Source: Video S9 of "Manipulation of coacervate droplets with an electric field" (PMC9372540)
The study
The authors make liquid coacervate droplets from two oppositely charged components (for most experiments the polycation PDDA and ATP), transfer them to deionized water, and test how they respond to electric fields. There are no cells in this movie.

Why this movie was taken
It looks at small droplets lying around one giant droplet (about 60 µm across in the matching figure) when an alternating field is applied. It is a single-panel 3D confocal rendering seen from the side. Colour is height, not a marker: red is 0 µm (bottom), through yellow and green to blue above 25 µm. The colour scale ends just under 30 µm, so probably only the lower part of the giant droplet was imaged, hence its bowl shape with a flat top. The fluorescent label is not stated for this movie. A printed label gives the field state; it reads "Field OFF" in the first and last frames. The matching figure gives 44.6 V/cm at 100 kHz along the x axis; that the movie used the same values is likely but not stated. Frame interval is not given.

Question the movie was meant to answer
Does the arrangement of the small droplets around a giant droplet depend on the field, and if so how?

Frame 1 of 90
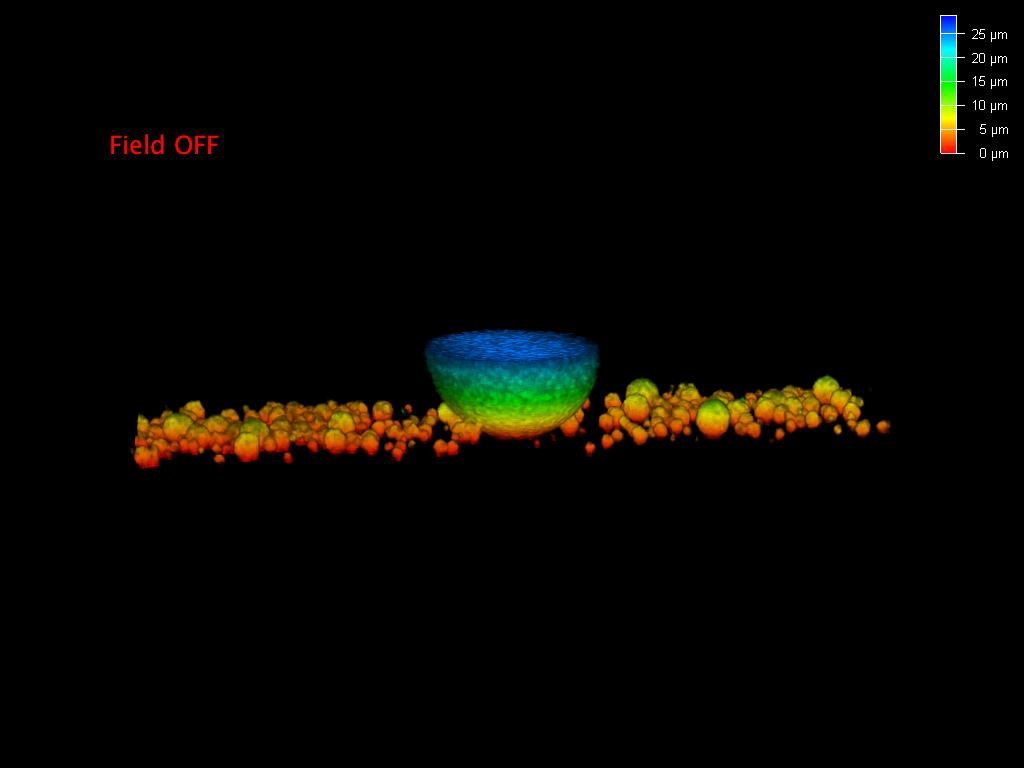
These droplets are coacervates, dense liquid compartments that condense when two oppositely charged components, probably PDDA and ATP here, bind and separate from the surrounding water. They are membrane-free protocell models. As liquids, they should round up under interfacial tension and merge when they touch. In other work on PDDA/ATP droplets, transfer to deionized water stops fusion; the proposed cause is an electrostatically crosslinked surface layer, because surface charge alone did not explain it (PMC11338219).

With the field off, gravity appears to set the arrangement. The small droplets, from a few to roughly 10 µm across, lie on the chamber floor, with even the largest topping out near 10 µm. They stay round and distinct although crowded, so any fusion must be slow. They are scattered on both sides of the giant droplet, some close to its base under its curved flank, with no obvious chains or piles against it. The giant droplet also rests near the floor; its flat top is probably where the imaging stack ends.

The experiment asks whether an alternating field reorganizes this sediment. The field should polarize every droplet, and the giant one should distort the field around itself, creating gradients that could pull neighbours in or push them away. Net electrophoresis should average out if the frequency is near 100 kHz.

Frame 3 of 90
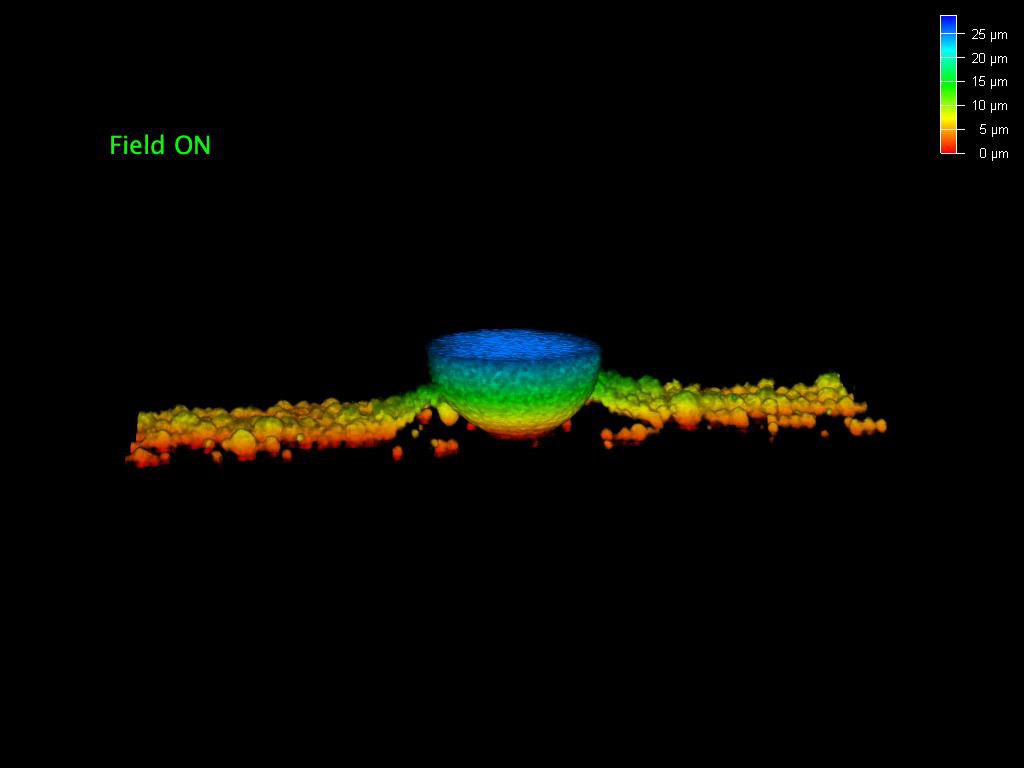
With the field on, the droplets behave as induced dipoles, and this attraction now outweighs gravity. First the neighbours closest to the giant droplet lift slightly while most others still lie scattered. By the current frame the sediment has drawn into rows running toward the giant droplet, and their inner ends rise off the floor to meet its flank at roughly 10 to 15 µm.

Dipoles attract head to tail along the field, which probably builds the rows. The polarized giant droplet should concentrate the field at its two field-facing poles, near its mid-height, so dielectrophoresis would pull neighbours inward and upward. Both sides tilting toward it fits this better than one-way electrophoresis; field-driven flow could contribute.

A few droplets stay on the floor, including some beneath the giant's flank, where the pull may be weaker. The rows remain beaded, so contact has not brought wholesale fusion, and the giant droplet barely changes shape or position.

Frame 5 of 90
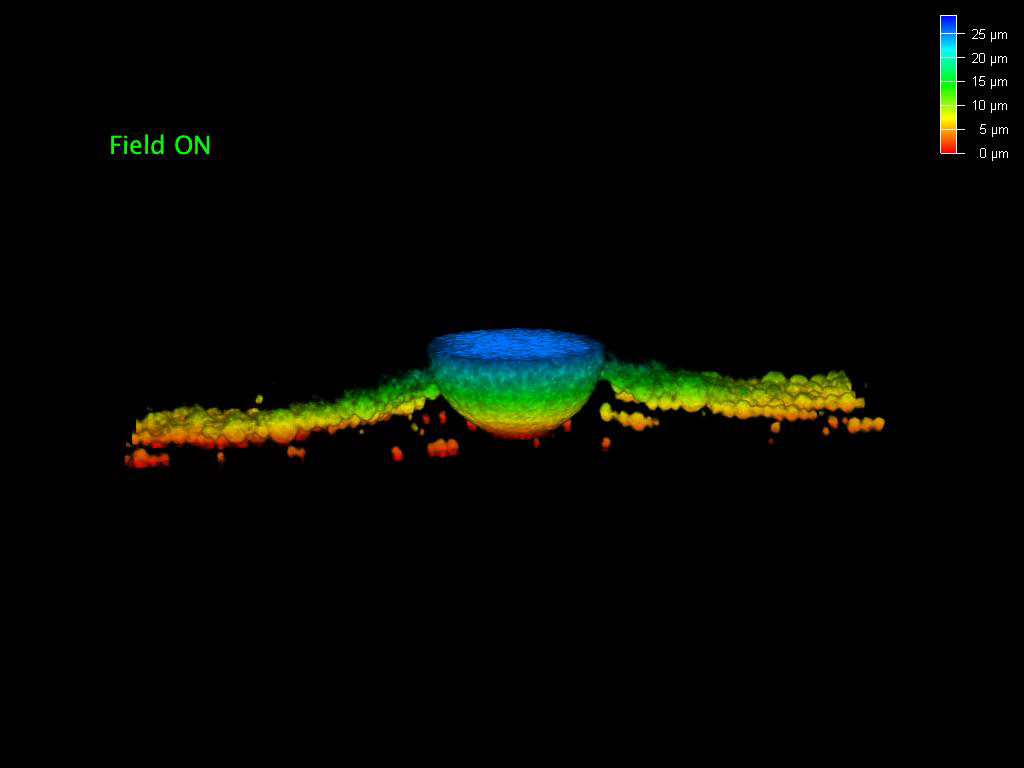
The lift is spreading outward along the rows, as if each raised droplet helps pull up the next. The inner ends have climbed from roughly 10 to 15 µm up to about 15 to 20 µm on the giant droplet's flank, and stretches farther out have left the floor, so both sides form ramps with open water beneath. Probably the droplets, bound head to tail as dipoles, pass the giant's upward pull along the row while their weight holds the outer parts lower. Direct dielectrophoresis on each droplet should also contribute, but it fades quickly with distance.

Recruitment continues: a large droplet hanging below one flank rises and packs against the row's inner end, and a short chain under the other flank begins to tilt up. A few small droplets remain near the floor under the giant, away from its field-facing poles. The rows still look beaded where resolved; the hazy upper edges may be droplets moving during the scan.

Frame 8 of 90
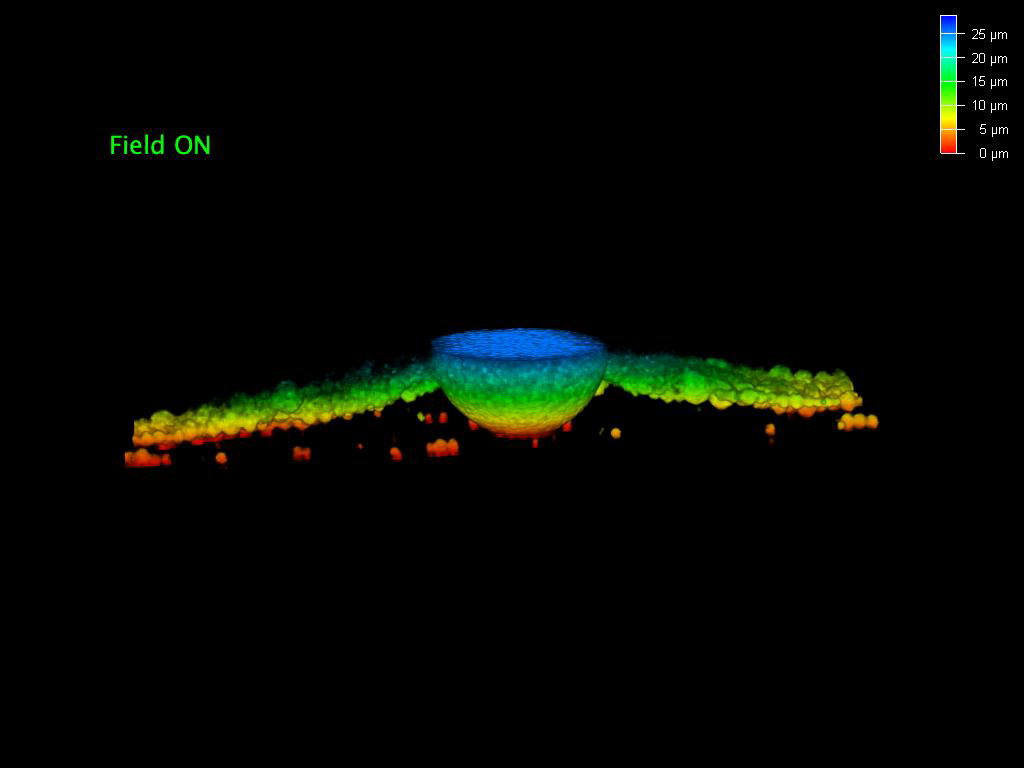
The rows are now swinging up as connected ramps, with the middle stretches catching up to the inner ends. On the side where only the inner part had tilted, the sag disappears and the row becomes an almost straight slope from near the floor to the giant droplet's flank. A large droplet partway along it climbs several micrometres but hardly moves inward, so this is mainly lifting of an already assembled row. Its largest step comes early, then it rises more slowly.

A straight row suggests tension along it: head-to-tail dipole attraction probably holds the droplets together while the giant's field-facing pole pulls from above. Weight and the lower outer parts, which rise little and may continue beyond the imaged volume, would resist this.

The short chain under the other flank rises and joins that row's underside. Several isolated droplets and short chains still sit low, so lift seems to depend on position and linkage. Rounded outlines persist, without clear fusion.

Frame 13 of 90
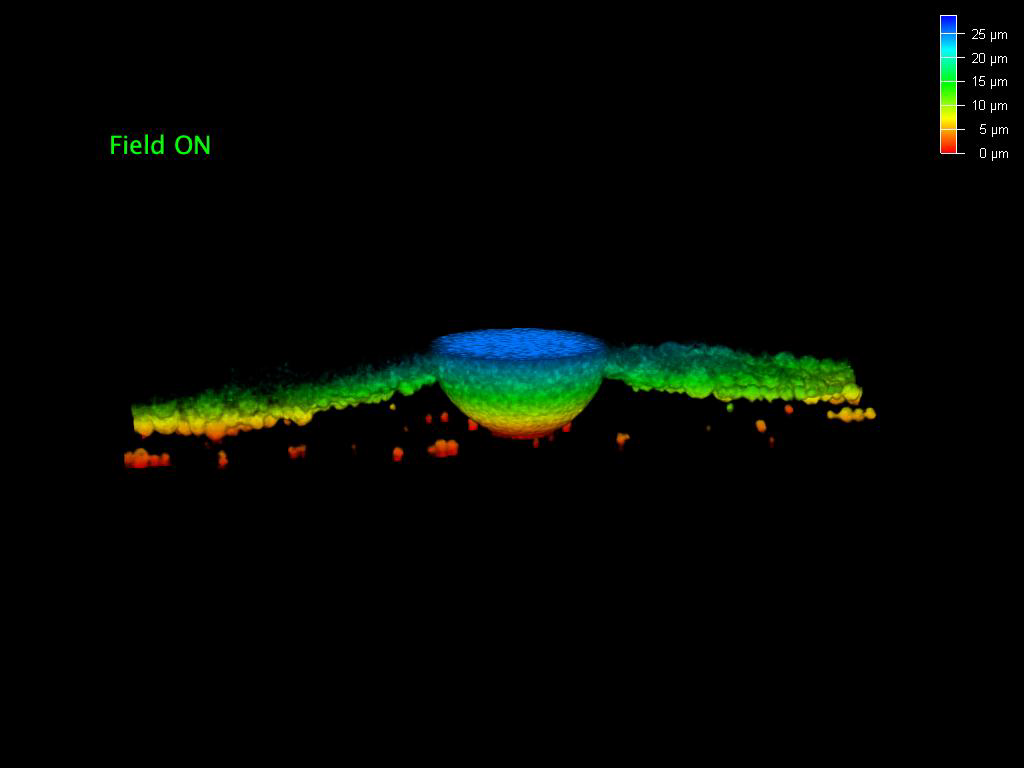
The lift has now reached the outer parts of the rows, so the assemblies rise more as whole bodies than by their inner ends alone. Both rows still slope down away from the giant droplet, by about 8-10 µm along their length; the oblique view makes one of them look level. That row is the higher of the two along its middle, roughly 14-16 µm against 10-13 µm, and its inner half tops out near 20 µm. The lower row drops to about 9 µm and then runs almost level. On both sides the outer undersides, close to the floor before, climb to about 5 µm or more, so the outer parts lag behind the inner ends.

Dipole attraction along the row probably favours alignment with the horizontal field, so the outer parts swing up, while the giant's field-facing pole, which should lie near 30 µm, pulls the inner end from above. Weight and water drag oppose both.

Linkage still matters. A short chain beyond the higher row's end rises slightly, while single droplets stay low and one near the giant's base sinks a few micrometres. Gravity may win there, or the giant's dipole may repel droplets lying off its field-facing poles. The rows remain beaded.

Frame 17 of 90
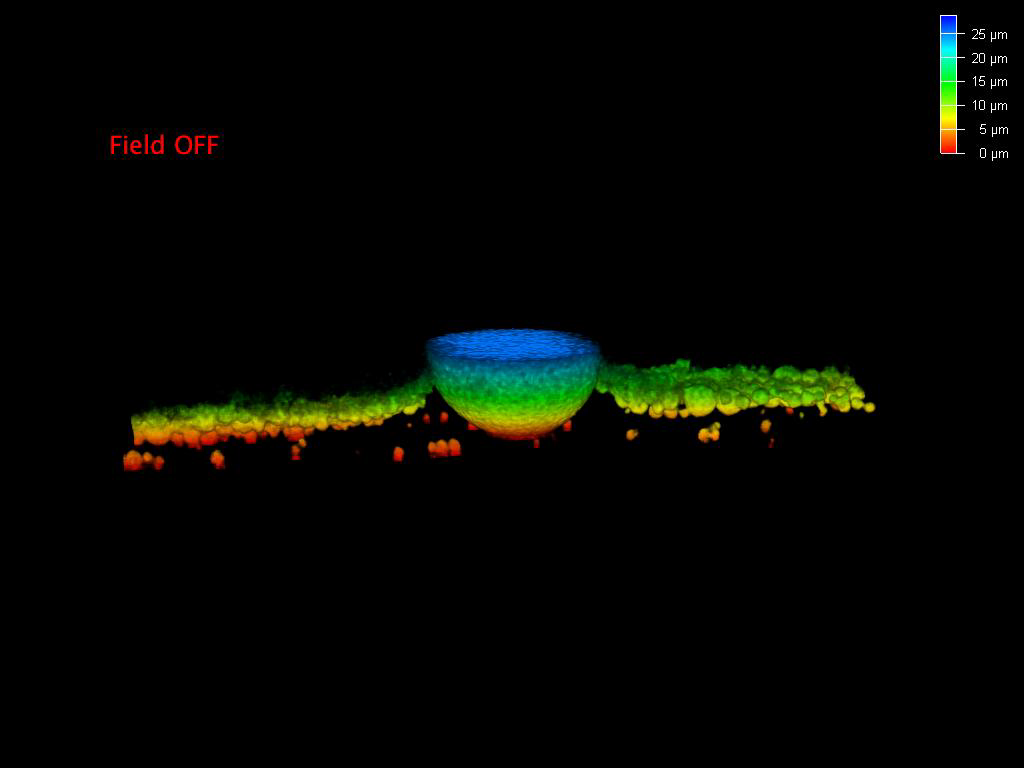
Switching the field off removes the dipole attraction that held the rows up, and gravity takes over. While the field is still on, the rows stay high and recruitment continues: the short chain beyond the higher row's end rises and joins its underside, and small droplets gather into a clump below that row. Once it is off, both rows sink, most at their inner ends. The higher row's inner half tops out near 20 µm before and about 15 µm after, and the lower row flattens as its outer underside nears the floor.

Induced charge should relax almost instantly, so the gradual descent probably reflects slow settling through water. The lift therefore needed continuous field input, which supports the induced-dipole explanation. The rows outlast the field but are loosening: single droplets now hang from the higher row's underside with gaps between them. They remain round and distinct, so close packing has not caused clear fusion. The giant droplet shifts about 2 µm sideways relative to nearby floor droplets, perhaps because the pulls on its two sides have gone.

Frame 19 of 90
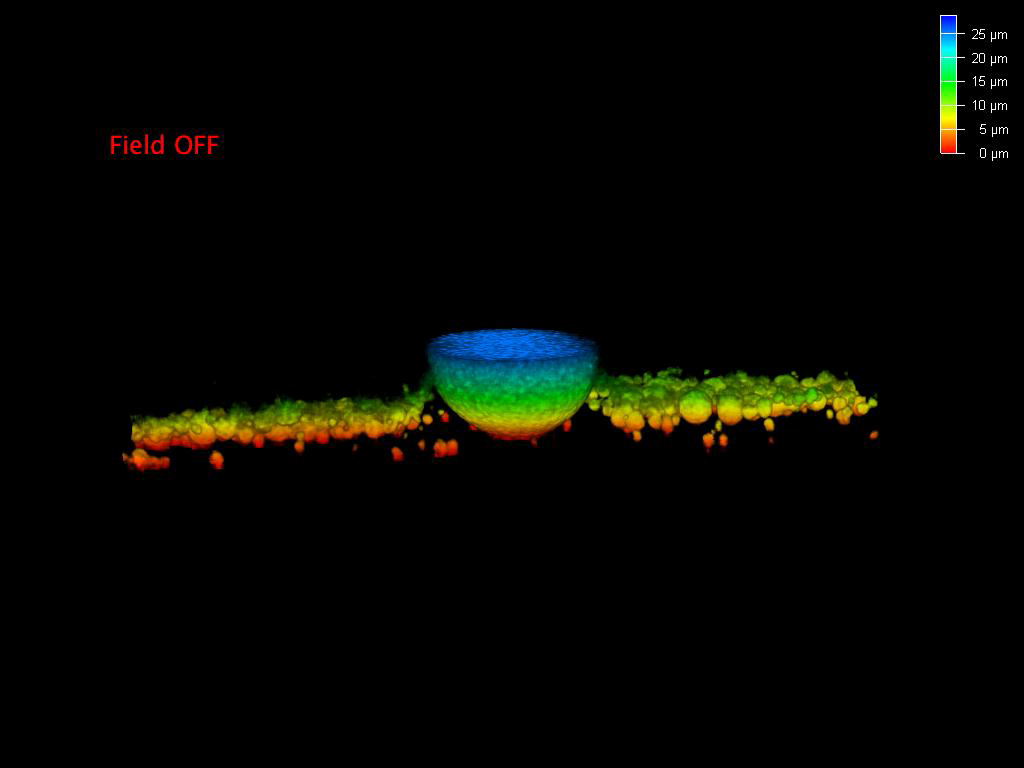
Without the field's dipole attraction, the rows keep settling and come apart into individual droplets. Each droplet now sinks under its own weight, the large ones apparently fastest. On the side of the higher row, big droplets bulge from the underside, which deepens from roughly 7 to 5 µm near the giant droplet, while tiny ones linger along the top at 10 to 15 µm. This fits Stokes settling, where speed rises with the square of droplet size, although crowding and neighbours still in contact would blur the sorting.

The bridges to the giant's flank thin on both sides, leaving separate droplets with gaps beside it, so the attachment was probably field-induced rather than adhesive. Two large neighbours also open a gap between them. Clear separation after packing strengthens the case that their surfaces resist fusion; the sharper outlines may also reflect slower motion during the scan. The lower row sinks less, being already near the floor.

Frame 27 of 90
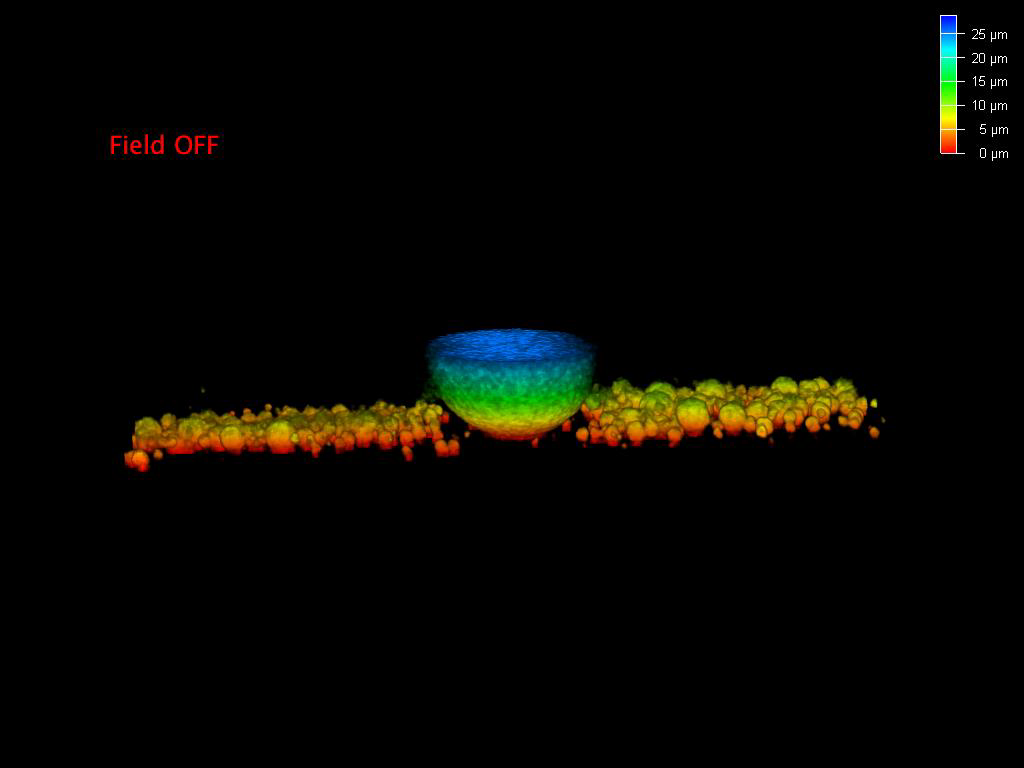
The droplets are finishing their fall, and the raised rows have become a low layer on or near the floor. Most of the descent comes early. The tiny droplets lingering at 10 to 15 µm over the side of the higher row drop into the layer, and little sinks after that. The sorting has now reversed: large droplets stand out as domes near 10 µm because smaller ones have settled around them. This fits Stokes settling, with large droplets landing first and small ones catching up, then the floor and neighbours stopping them.

On the opposite side the raised inner end also collapses, leaving open water beneath the giant droplet's flank. Droplets still lie beside the giant on the other side, but low down, so gravity and packing probably hold them there.

The droplets stay crowded in bands rather than returning to their earlier scatter. Gravity reverses the lift, but only diffusion or weak repulsion would spread them sideways. They remain round and distinct, without clear fusion.

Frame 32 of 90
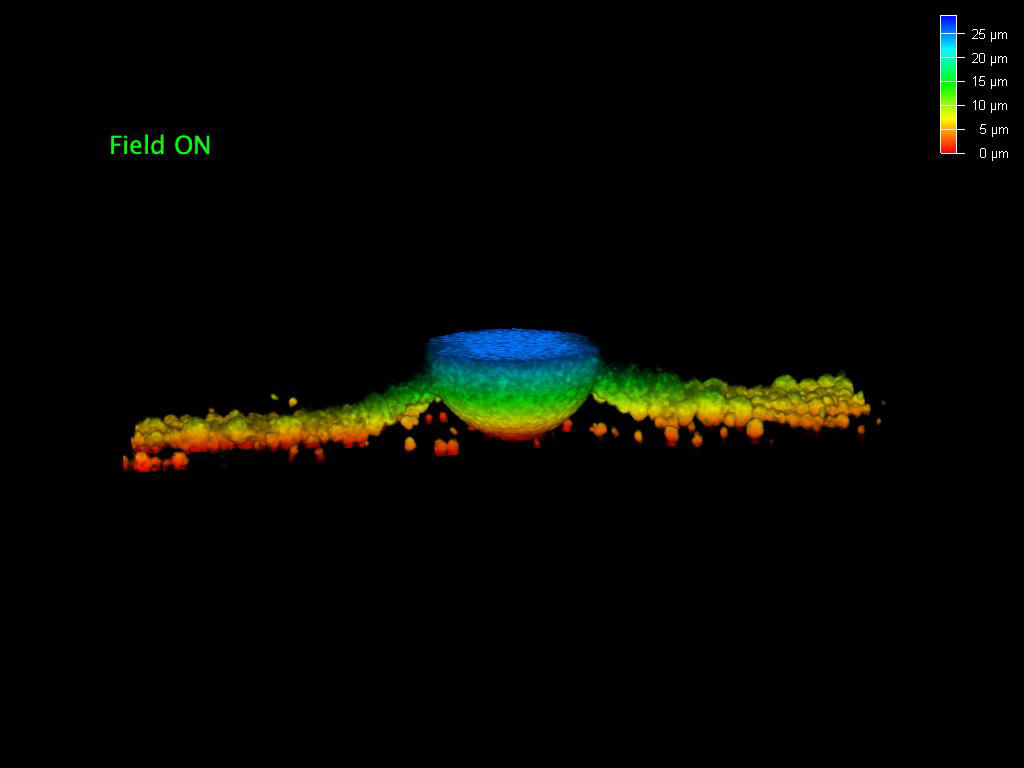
The second field pulse rebuilds the lifted rows, so the arrangement can be switched on again and the droplets have kept their ability to polarize. Before it, the sediment hardly changes height with the field off: the droplets jostle, and the bands loosen only slightly, widening by a few percent. This supports slow sideways spreading and shows that settling was nearly complete.

When the field returns, the nearest neighbours first tighten against the giant droplet. The inner ends then climb its flanks on both sides, from below about 10 µm to roughly 10 to 15 µm, opening water beneath them. The outer stretches still lie low, repeating the inside-out order of the first pulse, as expected if the pull is strongest near the giant's field-facing poles.

The bands left by the first pulse provide ready-made neighbours, so less gathering is probably needed. Single droplets remain on the floor beneath the rows, including a small group near the giant's base, again suggesting that lift depends on position and linkage. The giant droplet barely changes.

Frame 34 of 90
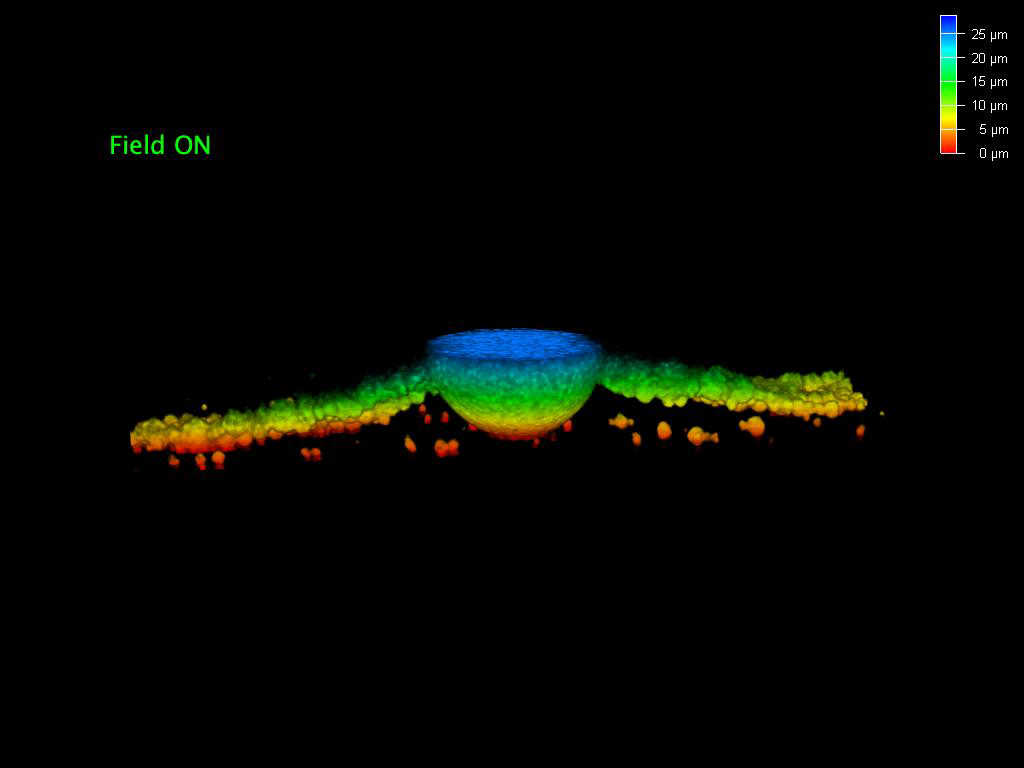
The second lift is spreading outward along the rows, as in the first pulse. The inner ends climb from roughly 10 to 15 µm to about 15 to 20 µm on the giant droplet's flanks. On one side the sag straightens into a ramp whose outer end hardly rises. On the other side, the inner half lifts while the outer underside pulls up by a few micrometres, so this row also becomes thinner and more compact. Droplets hanging beneath it are drawn into its underside, probably by dipole attraction to the row.

The droplets left below show the same interaction on a smaller scale. Several gain small partners at their sides, forming short clusters that lie roughly parallel to the rows. This fits head-to-tail attraction along the field, so these stragglers are probably polarized too but too far from the row or the giant's field-facing poles to be lifted. Bumpy outlines in both rows and clusters give no clear sign of fusion.

